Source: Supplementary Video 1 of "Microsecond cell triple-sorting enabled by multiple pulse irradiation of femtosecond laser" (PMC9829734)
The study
The authors build a microfluidic chip in which a fluorescence detector triggers zero, one or two femtosecond laser pulses according to how bright a passing bead or cell is, and test whether the pulses can change its path.

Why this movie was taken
It belongs to the bead tests and is the single-pulse condition. Polystyrene beads (3 or 10 µm; the size here is not stated) flow next to one channel wall at about 200 mm/s. The pulse (8 µJ in the bead tests) is focused inside the pocket in that wall, not on the bead. The view is greyscale high-speed imaging with no fluorescence colour. The main channel (70 µm wide) crosses the frame, the pocket (40 by 60 µm) opens from its lower wall, and three outlets branch at the right: Channel 1 is nearest the pocket wall, Channel 2 in the middle, Channel 3 farthest. The paper gives 100,000 frames per second for its camera; no clock or scale bar is printed.

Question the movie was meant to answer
What does a single pulse do to a bead's path, and which outlet does the bead enter?

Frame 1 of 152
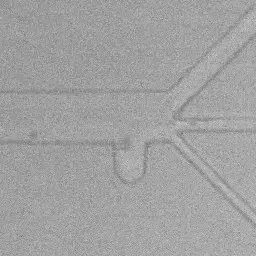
This is a physical system with no living cells: polystyrene beads carried by liquid through a 70 µm channel, past a liquid-filled side pocket and into three outlets. At about 200 mm/s in a channel this small, water-like flow should be laminar (Reynolds number around 14), so a bead largely stays on its streamline, and its distance from the wall decides its outlet. Beads hugging the pocket-side wall would be expected to drain into Channel 1 if undisturbed. The much wider Channel 3 probably draws a large share of the flow from the far side.

The experiment asks whether one pulse focused in the pocket can move a bead onto another streamline. In other work, such pulses ionise water and create a short-lived cavitation bubble; here its expansion would probably push liquid out of the pocket and across the bead's path.

For now the flow appears undisturbed, with no bubble in the pocket. A faint dark spot upstream, close to the pocket-side wall, is probably the incoming bead; scaled to the channel width it is roughly 10 µm across, favouring the larger size. A second dark patch at the pocket's upstream lip could be another bead or a fixed blemish, which later frames should settle.

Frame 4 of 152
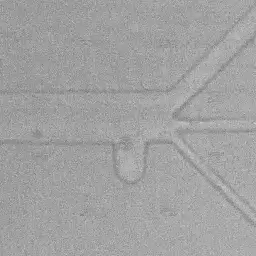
The bead is being carried along undisturbed, and nothing has pushed it sideways yet. It has moved about 6 µm downstream in three frame intervals, scaled to the 70 µm channel. At the paper's camera rate, that is close to 200 mm/s, matching the stated bead speed. Its centre stays about 10 µm from the pocket-side wall, as expected for a bead held on its streamline by laminar flow.

The dark patch at the pocket mouth has not travelled with the flow, although a free bead there should have shifted by several micrometres. It is therefore probably a fixed blemish or stuck debris rather than a second bead in transit, though a bead caught in slow flow at the mouth is still possible.

The pocket shows no sign of a bubble, so this is the baseline before the pulse acts. The bead still has roughly 100 µm to go before the pocket, about half a millisecond at this speed.

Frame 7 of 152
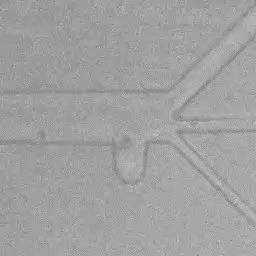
The bead is still simply riding its streamline, and the pulse has not yet had any visible effect. It advanced about 6 µm over these three frame intervals in small, steady steps. Together with the earlier stretch, that gives roughly 200 mm/s at the paper's camera rate, matching the stated bead speed. Its centre remains about 10–11 µm from the pocket-side wall, so there is no detectable sideways drift, as expected in laminar flow.

The dark patch at the pocket mouth has stayed within about a micrometre or two along the channel while the bead kept moving. This further weakens the idea of a second bead in transit, but does not separate stuck debris from a particle lingering in the slow fluid there.

No bubble is visible in the pocket. The bead has about 100 µm left before the upstream lip, so any push now would probably reach it too early to deflect it strongly.

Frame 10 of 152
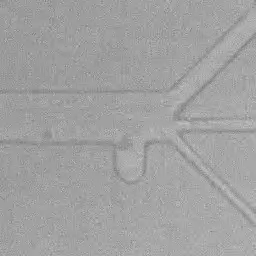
The bead is still carried passively along its streamline, and nothing has pushed it sideways. It advanced about 7 µm in three frame intervals, and about 18 µm since the first frame. At the paper's camera rate that is roughly 205 mm/s, and its centre remains 10–11 µm from the pocket-side wall.

That off-centre position probably makes the bead slower than most of the liquid. In a roughly parabolic flow profile, fluid this close to the wall would move at about half the midstream speed. The mean flow is therefore probably faster than the bead, and my earlier Reynolds number somewhat low, though still laminar.

The dark patch at the pocket mouth has kept its place and only varies in contrast, which again favours stuck material or a blemish. The pocket shows no bubble. With about 90 µm left to the upstream lip, the bead should arrive in roughly 45 frames if undisturbed.

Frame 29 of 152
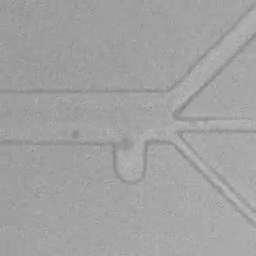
The bead is still carried passively along its laminar streamline, and the pulse has had no visible effect. It advanced about 38 µm in 19 frame intervals, without a burst or pause. At the paper's camera rate that is about 200 mm/s, the same pace as before, so the flow is steady.

The bead's centre remains 10–11 µm from the pocket-side wall. Any inertial lift away from the wall is therefore too weak to show over this distance. The bead now has a clearer outline about 10 µm across, strengthening the case for the larger size.

The dark patch at the pocket mouth has stayed put throughout, so it is very probably fixed: stuck debris, or perhaps a mark left by earlier pulses.

The pocket holds no bubble. The bead is about 53 µm from the upstream lip, roughly 26 frames away if undisturbed.

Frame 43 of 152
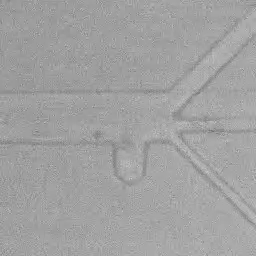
The bead is still a passive passenger on its laminar streamline, and no push from the pocket is visible yet. It advanced about 30 µm in 14 frame intervals, roughly 215 mm/s at the paper's camera rate, in even steps. Its centre remains 10–12 µm from the pocket-side wall, so it has neither slowed nor turned as it nears the opening.

Liquid beside a side pocket usually bends only slightly toward the mouth, while the pocket itself holds a slow recirculation. Any such bend is not yet detectable in the bead's path.

No bubble or displaced liquid can be made out in the pocket. The patch at its mouth looks fainter but has not moved, and the picture is noisier here, so this is not evidence of a pulse. The bead is about 23 µm from the upstream lip, some 11 frames away, so a push could soon act on it at close range.

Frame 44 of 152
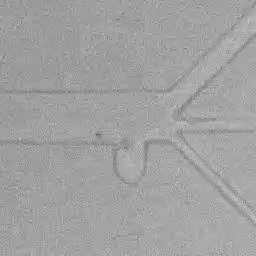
The bead is still carried along its laminar streamline, and the pulse has had no visible effect in this single frame interval. It moved about 2 µm downstream, the step expected at roughly 200 mm/s and the paper's camera rate, and its centre stays about 10 µm from the pocket-side wall.

The patch at the pocket mouth is distinct again in the same place, so its fading in the previous frame was an image effect, which supports fixed material there. The outlet walls also look redrawn, but this is a compression refresh across the whole picture and does not show liquid being displaced.

The pocket holds no visible bubble. A bubble that grew and collapsed entirely between exposures could be missed, but it would probably have left the bead displaced sideways, and no such shift is seen. The bead is now about 21 µm from the upstream lip, some ten frames away.

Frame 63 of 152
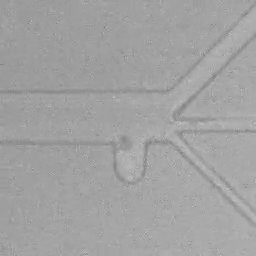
The bead has reached the pocket mouth and dips toward it while crossing, still with no visible push from the pulse. It advanced about 32 µm in 19 frame intervals, roughly 165 mm/s at the paper's camera rate, and passed the upstream lip around frame 54, as predicted. From about frame 52 its centre sinks from about 10 µm to about 6 µm above the wall line. The flow probably causes this dip: where the wall ends, near-wall streamlines spread a little way into the opening and carry the bead with them.

The bead now overlaps the dark patch, which kept its place as the bead drew alongside. That confirms two separate objects and favours fixed material, perhaps at a different depth. The pair seems to shift little over the last three frames, but the merged outline hides the bead's true position, so a brief slowing or contact there cannot be confirmed or excluded.

No bubble is visible in the pocket. Liquid driven out of the pocket now would probably strike the bead almost directly.

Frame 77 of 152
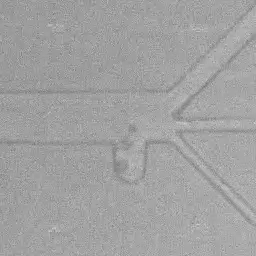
The single pulse has now acted, and the bead has been thrown away from the pocket. Up to frame 73 the bead stays low in the mouth, about 4–6 µm from the wall line, and the pocket is clear. In frame 74 alone, a dark disturbance reaches across the pocket from its upstream wall to its downstream wall, and the bead, drawn out into a faint streak, is already about 15 µm from the wall line. By frame 75 only a compact dark body, about 17 µm across, remains roughly 30 µm deep beside the upstream pocket wall. By frame 77 the bead's centre is about 18 µm from the wall line.

The bead covered about 10 µm sideways in one frame interval, 10 µs at the paper's camera rate. That is near 1 m/s, far too fast for lift or diffusion, so liquid expelled by a cavitation bubble probably carried it. In other femtosecond-laser work such bubbles are tens of micrometres wide and last about 10 µs [PMC9643501]; the one-frame disturbance fits that, but one picture cannot show whether it is the bubble itself or stirred remnants.

Before the push the bead was still moving downstream, somewhat slower than upstream, as expected in the slower liquid near the mouth; its overlap with the patch blurs the detail. During the push its downstream progress stops for about four frames. The patch stays at the mouth, which supports fixed material. The bead's outlet is still undecided.

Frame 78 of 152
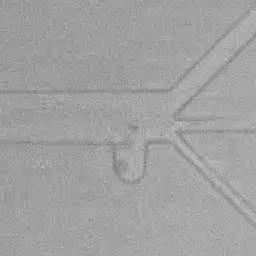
The bead is now moving away from the pocket much more gently, so the main push from the pulse is probably over. Its centre lies about 18–20 µm from the wall line, a change since the previous frame that is close to the measuring error, and any downstream step is only about 1–2 µm. The bead's main sideways jump took about one frame interval, and it has gained only a few micrometres since. A 10 µm bead in water loses its own momentum within roughly 6 µs, less than one frame interval, so it should simply follow whatever the liquid does: the expelled liquid has probably nearly stopped, and the channel flow should take over again.

The dark body beside the upstream pocket wall persists with little change. An empty vapour bubble this small should collapse in about a microsecond, so after some 40 µs it is more likely residual gas, or material moved by the pulse, than the driving bubble itself. In other work, femtosecond pulses in water-based media often leave gas bubbles that outlive the vapour bubble by milliseconds or more [PMC9643501].

The bead is now level with the entrance to Channel 2, about 58 µm ahead, but the streamlines may still bend before the junction.

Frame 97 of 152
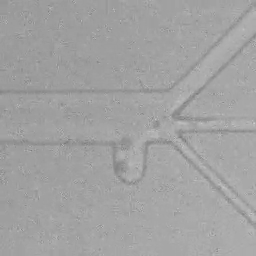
The bead is back to being carried passively and has kept its sideways displacement, as expected in laminar flow, where a particle moved to a new streamline has nothing to return it to the old one. It travelled about 31 µm in 19 frame intervals.

Meanwhile the bead drifts slowly and steadily further from the wall line, from about 18–19 µm around frame 82 to 24–25 µm by frame 97. At roughly 40 mm/s, about a quarter of its downstream speed, this drift is far slower than the push and is probably not more of it; more likely the streamlines slant outward beyond the pocket as liquid heads for wide Channel 3. Still level with Channel 2's entrance, and about 22 µm short of the corner dividing Channels 2 and 3, the bead could enter either.

Its speed, about 165 mm/s at the paper's camera rate, is lower than upstream, though my simple parabolic profile predicted faster flow here. Spreading flow at the junction, or a changed depth, might explain this.

The dark pocket body and the mouth patch both remain in place. A body lasting another 190 µs is not the original vapour bubble, and a patch that stayed through the push is probably stuck.

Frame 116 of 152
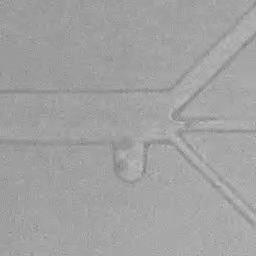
The bead has entered Channel 2, so the sideways push set off by the single pulse, plus the gentle outward drift that followed, was enough to change its outlet without carrying it as far as Channel 3. Its outward drift ended around frame 106, about 26 µm from the pocket-side wall line. It then settled back to about 24 µm as it passed below the corner dividing Channels 2 and 3, so it had joined liquid converging on the middle outlet. It now lies nearly 20 µm inside that outlet, which is about 16 µm wide.

The bead travelled at about 190 mm/s until frame 110, then covered roughly 17 µm in six frames, about 280 mm/s. It probably sped up as liquid converged into the narrow outlet, although its outline is poorly resolved at frame 113.

Its original line, about 10 µm from the wall, was level with Channel 1. That suggests Channel 1 without a pulse, but only the zero-pulse control can confirm it. The dark pocket body and the mouth patch remain behind.

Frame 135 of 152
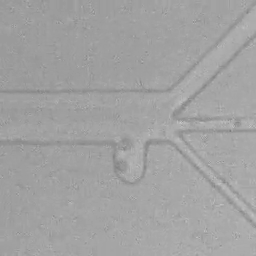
The bead is now well inside Channel 2 and being carried downstream with no sign of turning back, so the outlet is settled for this single-pulse run. It travelled about 68 µm in 19 frame intervals, roughly 360 mm/s at the paper's camera rate and about twice its speed before the junction. Because the bead keeps this pace along the outlet, the speed-up was not an artefact of its blurred entry; the liquid probably moves faster in this narrower passage.

The bead entered close to the outlet's midline and now rides about 2 µm off it, toward the Channel 3 side. A 10 µm bead nearly fills this 16–17 µm passage, so it has only about 3 µm of clearance on each side and the offset says little about its entry. It was therefore not a marginal choice between outlets, although a much larger displacement would have carried it past the dividing corner.

The pocket body stays in the same place with the same contrast. After some 0.6 ms it could be stuck debris or slowly dissolving gas; persistence alone cannot decide.

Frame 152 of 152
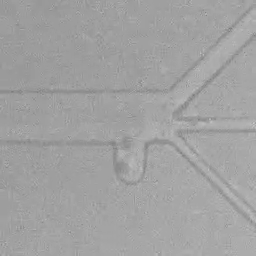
The bead completes its exit through Channel 2, carried by the outlet flow until it leaves the view between frames 141 and 143. Until then it keeps slightly to the Channel 3 side of the outlet's midline and moves at roughly 350 mm/s at the paper's camera rate, so the fast flow in this narrow passage is sustained.

The run's answer is that one pulse took a bead from a line about 10 µm from the wall, dipping to about 5 µm at the pocket mouth, out to about 18 µm, with most of the jump inside one 10 µs frame interval. Laminar flow kept that gain and added a slow drift of a few micrometres, and the bead entered the middle outlet. Liquid driven by a cavitation bubble remains the best explanation, but the bubble's growth and collapse were not resolved. One bead cannot show how reliable the shift is.

The pocket body remains after nearly 0.8 ms, with no clear shrinkage or drift. That lifetime is no argument against gas: bubbles left by femtosecond pulses in water-based media last on average more than 100 ms in other work [PMC9643501]. Stuck debris or a mark on the wall also remain possible.

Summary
This is a physical system without living cells: a polystyrene bead, about 10 µm across, carried by laminar flow that largely holds it on one streamline. Times assume the paper's 100,000 frames per second, which gives the bead its stated speed. From 0 to about 0.5 ms (frames 1–54) the bead travels at roughly 200 mm/s, about 10 µm from the pocket-side wall. It reaches the pocket mouth near 0.53 ms and dips to about 4–6 µm from the wall line, probably on streamlines that spread into the opening. Between 0.72 and 0.73 ms (frames 73–74) a dark disturbance appears across the pocket and the bead jumps about 10 µm outward in one frame interval, reaching about 18 µm from the wall line by frame 77. The disturbance shrinks within one frame to a compact dark body. Liquid driven out by a cavitation bubble is the best explanation, but bubble growth and collapse were not resolved. The flow preserves the shift and adds a slow outward drift to about 25 µm by 0.96 ms. The bead is inside Channel 2 by 1.15 ms, speeds up to about 360 mm/s in this narrower passage, and leaves the view near 1.4 ms.

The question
For this bead the movie answers clearly: it is displaced sideways by more than 10 µm within tens of microseconds and enters Channel 2, the middle outlet. Frames 1–54 show the original near-wall path, frames 54–73 the dip at the mouth, frames 74–77 the push, frame 97 the retained displacement, and frames 116–135 the bead inside Channel 2. The movie only partly answers what the pulse caused. No flash is seen, the one-frame disturbance in frame 74 may or may not be the bubble itself, and the expected undisturbed route into Channel 1 needs the zero-pulse control, which is not among the released movies. In the two-pulse bead movie the bead is thrown about 40 µm and goes to Channel 3, which fits displacement setting the outlet. One bead cannot show reliability.

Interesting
1. The dark pocket body persists from frame 74–75 to frame 152, about 0.8 ms, with steady contrast. A vapour bubble of that size could not last, but gas left after femtosecond pulses can last 100 ms or more [PMC9643501]. Similar dark bodies appear at the pulses and remain in the pocket in both two-pulse movies. There, separate bright-centred bubbles also leave the pocket and drain into Channel 1. The body here could be gas, debris or wall damage, and could alter later pulses. Its persistence is fairly certain, its identity unknown. Longer recording, degassed medium and inspection of the wall after pulsing would distinguish these.

2. The bead dips toward the pocket before the push and moves somewhat slower there, while its downstream progress stops only during the push. The dip would bring a particle closer to the outgoing liquid, so pulse timing might set how far it is thrown. Confidence is moderate for the dip and low for the slowing, because a fixed patch at the mouth overlaps the bead. Tracking beads without pulses past a clean mouth would test it.

3. The displacement has two stages: a rapid push, then a slow outward drift from about frame 82 to 106, probably slanting streamlines. The drift adds several micrometres, so the flow split among the outlets may help set the sorting margins along with the pulse. Confidence is moderate; many beads of both sizes and tracer flow maps would test it.

